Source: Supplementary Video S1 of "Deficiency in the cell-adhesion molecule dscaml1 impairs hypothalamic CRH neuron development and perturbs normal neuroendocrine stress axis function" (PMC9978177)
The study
The authors ask whether the cell-adhesion molecule gene dscaml1 has a role in the development of hypothalamic neurons expressing corticotropin-releasing hormone (CRH) and in the stress hormone axis of larval zebrafish.

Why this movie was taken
To follow individual CRH neurons of the neuroendocrine preoptic area (NPO) in a living, anaesthetised, agarose-embedded larva. The crhb:LRLG knock-in reporter labels crhb-expressing cells with RFP (magenta) by default, or GFP (green) after Cre recombination. Recombination was deliberately partial, so the two colours are intermingled and neighbouring cells can be told apart. No dscaml1 mutation is mentioned for this larva, but its genotype is not stated outright. Confocal, single panel, about 72 to 84 hours post fertilization; the printed clock runs from 0 to 690 min over 24 frames, so about 30 min apart. Arrowheads mark two cells, one green and one magenta. No scale bar in the frames.

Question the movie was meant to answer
What do individual labelled CRH neurons do over about 12 hours, in position and appearance?

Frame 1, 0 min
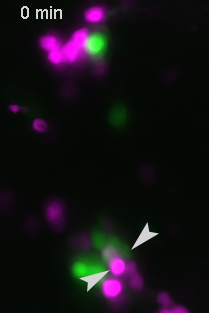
Neuroendocrine CRH neurons of the preoptic area sit at the top of the larval stress axis: their CRH drives pituitary corticotrophs to release ACTH, which makes the interrenal gland secrete cortisol. In zebrafish generally, this axis is becoming functional at about three to four days, while the CRH population is still growing, so the movie can ask whether labelled neurons stay put, switch crhb on or off, or are lost.

At the start, the neurons already differ widely in reporter level. Somata are packed into two main groups, possibly the two sides of the NPO, with a few cells scattered between. RFP versus GFP records only whether Cre recombined the locus, not neuron type; brightness reflects crhb-driven expression and accumulated protein, though depth also dims cells. In the marked group, the arrowheaded RFP neuron is bright, round and compact, whereas the arrowheaded GFP neuron is faint, perhaps because it has only recently begun expressing, or lies out of focus. A nearby soma appears to carry both signals, either RFP persisting after recombination or two cells overlapping in depth.

Between the groups, a small RFP-filled ring lies near a smaller fragment. These could be remnants of a dying neuron, perhaps engulfed, but one frame cannot establish that.

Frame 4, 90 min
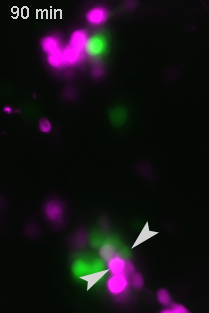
The CRH neurons mostly hold their places and their reporter levels over these 90 minutes, as expected of settled, postmitotic neurons whose stable fluorescent proteins change slowly. The arrowheaded GFP neuron is still faint, but it brightens by roughly a quarter over the first hour and then levels off. Its outline also becomes rounder and sharper, so it is probably settling into focus rather than raising crhb expression. The arrowheaded RFP neuron stays bright and round. The large RFP neuron beside it closes the gap between them, mainly between 30 and 60 minutes, until their outlines touch. This could be local soma rearrangement, or a slight tilt that makes cells at different depths overlap.

The RFP-filled ring and its companion fragment behave differently. They move apart, mostly in the first hour, while nearby neurons barely shift, and the ring becomes narrower. Independent movement argues against fixed somata and fits neuronal debris carried inside phagocytes, probably microglia, which in zebrafish generally clear dying neurons at this age. No phagocyte is labelled, and no neuron has been seen dying, so the source of this RFP remains unknown.

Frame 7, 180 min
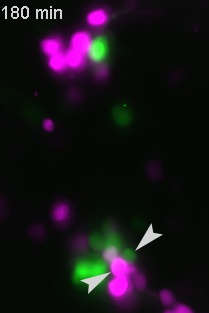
The CRH neurons are still holding their neighbourhoods and reporter identities, while the RFP-containing debris between the groups is being broken up or carried away. The smaller fragment reshapes by 120 minutes, is down to small specks by 150, and leaves at most a trace at 180. The ring loses its hollow centre by about 150 minutes and ends as a smaller, filled body. Shrinkage and fragmentation within hours fit degradation inside a phagocyte, probably a microglial cell. The fragment lies at the edge of the imaged field, however, so part of it may simply have moved out of view or out of depth. Neither body came from a neuron seen dying here.

The arrowheaded GFP neuron now stands out as a small, round soma, distinct from its blurred GFP neighbours. Its signal peaks at 120 minutes and then partly falls back, so this is better read as a modest shift in position or focus than as steadily rising crhb expression. The arrowheaded RFP neuron remains bright and in contact with its large neighbour, and looks slightly less round, with no blebbing or fragmentation to suggest it is dying.

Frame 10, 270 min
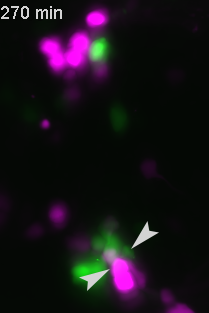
A new GFP soma is becoming visible close to the farther group. Nothing could be seen there at the start; it is distinct by 210 minutes and stronger by 270, while the faint GFP soma next to it stays level. This is what a neuron newly switching on crhb would look like as GFP accumulates, although a cell rising slowly into focus is also possible.

The arrowheaded GFP neuron looks less smooth: it is round at 180 minutes, dimmer at 210, and irregular by 270, with tiny GFP specks at its edge. This could be early soma breakdown, but a focus change or deformation among neighbours would look similar, and another GFP neuron shows a speck in the same frame, so the specks are weak evidence of death.

The arrowheaded RFP neuron stays bright, but the large neighbour presses closer or overlaps it more, mainly after 210 minutes, until the two nearly share one elongated outline. Neither fragments. Most other CRH neurons keep their places and reporter identities.

The former RFP ring keeps shrinking to a small round body, which supports continued digestion of debris, probably in a phagocyte. A faint RFP neuron between the groups shows a thin process, also visible at 120 minutes, so it is drifting in and out of focus rather than newly growing.

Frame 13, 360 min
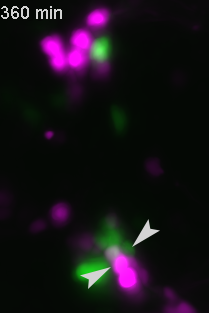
The arrowheaded GFP neuron has kept its soma intact: it is a compact oval again by 300 minutes and stays compact through 360. Its irregular outline at 270 was therefore probably a passing change in focus or shape, and early breakdown is not supported. Its GFP stays faint, with no sustained gain or loss of reporter. The arrowheaded RFP neuron is also intact and bright. A waist now separates it again from its large neighbour, so the two are distinct cells whose apparent merging was mostly overlap or pressing together, not fusion.

The RFP debris still travels, moving steadily away from the farther neuron group while those neurons hold their places or shift slightly the other way. It changes little in size, which suits slow digestion inside a motile phagocyte, still a guess without a phagocyte marker.

The new GFP soma beside the farther group keeps brightening, which adds to the case for new crhb expression. The faint RFP neuron's process carries two RFP-rich swellings at 300 minutes, is a thin line at 330 and is faint at 360, so focus, not retraction, explains its coming and going.

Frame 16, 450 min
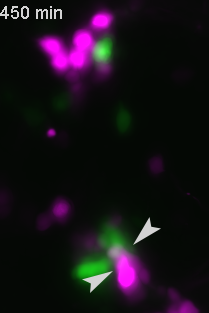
The arrowheaded RFP neuron narrows from a rounded soma to a tapered wedge against its large neighbour, mostly between 390 and 450 minutes, while the cells around it stay largely as they were. This may be early shrinkage, but overlap has mimicked merging here before, and the cell is still bright and unfragmented.

The arrowheaded GFP neuron dims but is not lost. It is a compact soma at 390 minutes, still outlined at 420 as an elongated body, and at 450 a fainter, granular crescent that has lost about a third of its signal since 360. Stable GFP would not clear this fast just because crhb was switched off, so the cell is either moving partly out of the imaged depth or starting to change. Steady signal in the adjoining GFP neurons argues against general focus drift, though a small local shift could account for a change this modest. Death of either cell is possible but unproven.

The RFP debris has nearly stopped travelling relative to nearby neurons and barely shrinks, so any phagocyte carrying it has probably paused. The new GFP soma near the farther group continues to brighten.

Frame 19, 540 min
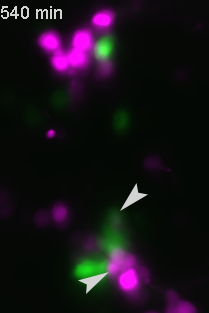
Both arrowheaded neurons now leave their places, the GFP neuron first. It is a faint soma near its old position at 480 minutes, has slid more than a soma's width toward the farther group by 510 as an oval, and by 540 is a blurred body at the far edge of the GFP neurons, more than two soma widths away. Its neighbours stay put, so it is either moving itself or being carried, possibly by a phagocyte.

The arrowheaded RFP neuron follows abruptly. It is still a bright, separate cell body at 480 and 510 minutes, though small relative to its large neighbour compared with the start, so some shrinkage may have begun. By 540 it has dimmed and shifted most of a soma's width toward the bright GFP neurons, away from the large RFP neighbour. Its departure uncovers dimmer cells it had overlapped, including the double-labelled soma, so the lobed cluster is not evidence that it has broken into fragments. The large neighbour stays bright and nearly in place, which argues against bleaching or general focus loss.

Sudden dimming with displacement after nine hours in place is the strongest sign so far that a marked neuron may be dying and being taken up by a phagocyte, though no death marker shows it.

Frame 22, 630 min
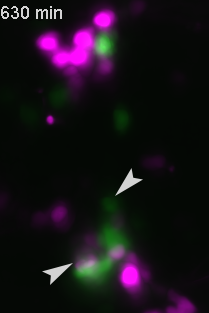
The arrowheaded RFP neuron is carried across its GFP neighbours and loses its normal soma form, which strengthens the case that it is dying. At 570 minutes it is a small, dim body well separated from its large RFP neighbour. It pauses there and by 600 is a hollow ring wedged against or over the paired bright GFP somata, whose signal shows a gap. By 630 it has moved more than a soma's width in half an hour and is an irregular cap on the far side of the GFP somata. The double-labelled soma and the large RFP neuron stay close to their places. A pause, then fast travel past nearly stationary neighbours, with a ring like the debris ring at the start, suggests a corpse being carried and digested by a phagocyte, probably microglial. The GFP signal beneath closes into a continuous, dimmer crescent by 630, so those cells were probably pushed aside or overlapped rather than damaged.

The arrowheaded GFP body shifts out by 570, back at 600 and out again by 630, ending fainter; its fate remains unclear. The older RFP debris moves again after 600 minutes, now back toward the farther neurons, as motile-cell cargo might, and a dim RFP body beside it moves with it.

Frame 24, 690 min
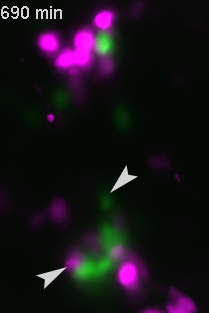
The arrowheaded RFP neuron's remnant keeps travelling: it is still sliding off the bright GFP somata at 660 minutes and lies beyond their far edge at 690, small, dim and with a fainter halo. It is now more than three soma widths from where it sat at 510. Its large RFP neighbour stays bright and nearly in place, so a whole-tissue shift cannot explain this. The sequence of dimming, ring and displacement best fits neuronal death followed by carriage inside a phagocyte, probably microglial, though neither a death marker nor a phagocyte is labelled. The GFP somata beneath form a continuous, brighter crescent again, so their earlier change was temporary displacement or overlap rather than damage.

The arrowheaded GFP body lies slightly farther out, blurred at 660 and small and uneven at 690. Shrinkage and departure from stable neighbours suggest the same fate, less securely because it is so faint.

The older RFP debris shuttles back and forth with the dim body beside it, as phagocyte cargo might. The GFP soma near the farther group is now about four times brighter over background than at 270 minutes, so this neuron has probably switched on crhb during the movie. Most CRH neurons have roughly held their position and reporter identity for nearly 12 hours, so any loss is selective.

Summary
CRH neurons of the preoptic area start the larval stress response by driving pituitary ACTH and, through it, cortisol release. Their number is set by new cells switching on crhb and by any cells lost. Over 690 minutes most labelled neurons roughly kept their place and their RFP or GFP identity, as expected of settled neurons with stable reporters, while the two marked cells did not. The faint GFP neuron dimmed modestly to 450 minutes, left its place between 480 and 510, and ended small and uneven more than two soma widths away. The RFP neuron stayed bright beside its large neighbour through 510, then dimmed and shifted at 540, was ring-like at 600, and lay beyond the adjoining GFP somata by 690. Both sequences suggest death followed by carriage inside a phagocyte, probably microglial. RFP debris present from the start shrank until about 270 minutes and kept moving among more stable cells, which fits the same clearance. Meanwhile one GFP soma appeared near the farther group and brightened steadily.

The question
Most individual CRH neurons stay in place and keep their reporter, but a few change abruptly: they lose their compact soma, dim or shrink, and leave their neighbours. The movie answers the position and appearance question clearly for the RFP neuron (510 to 690 minutes) and only partly for the much fainter GFP neuron (450 to 690). Death with uptake is the best explanation, because the RFP neuron's large neighbour stays bright and shifts only about half a soma width while the marked cell travels more than three. A companion movie from the same study supports this: a roaming, vacuole-bearing labelled cell, probably a microglial cell, covers a marked CRH neuron, whose GFP is gone from its place 15 minutes later. In the present movie no death or phagocyte marker confirms it. Tracking through crowded, 30-minute steps also leans on the arrowheads. One larva of unstated genotype cannot show how common this loss is or whether dscaml1 affects it.

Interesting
First, the RFP debris travels, pauses and reverses while neurons barely move (0 to 690 minutes), and after 600 minutes a dim RFP body moves with it. It is probably cargo in a motile phagocyte; I am moderately confident. Imaging with a microglial reporter such as mpeg1, at shorter intervals, would test this, and removing microglia should leave corpses where they formed.

Second, the two marked neurons, close neighbours at the start, leave within about an hour of each other, the GFP neuron first (by 510 minutes, RFP by 540), and in different directions. Zebrafish microglia have been reported to engulf only one apoptotic neuron at a time (PMC9674339), so two phagocytes may be involved. Local competition or shared signals could drive clustered loss, or it could be chance; my confidence is low. A live caspase or annexin V reporter in many larvae could compare timing between neighbours with random pairs.

Third, a GFP soma near the farther group, absent at 0 minutes, is distinct by 210 and brightens almost continuously to 690, while the faint GFP soma beside it stays level. It is probably newly expressing crhb, which would mean gain alongside loss, though a slow rise into focus is not excluded; I am moderately confident. Full-depth stacks with a constant nuclear marker would separate these.

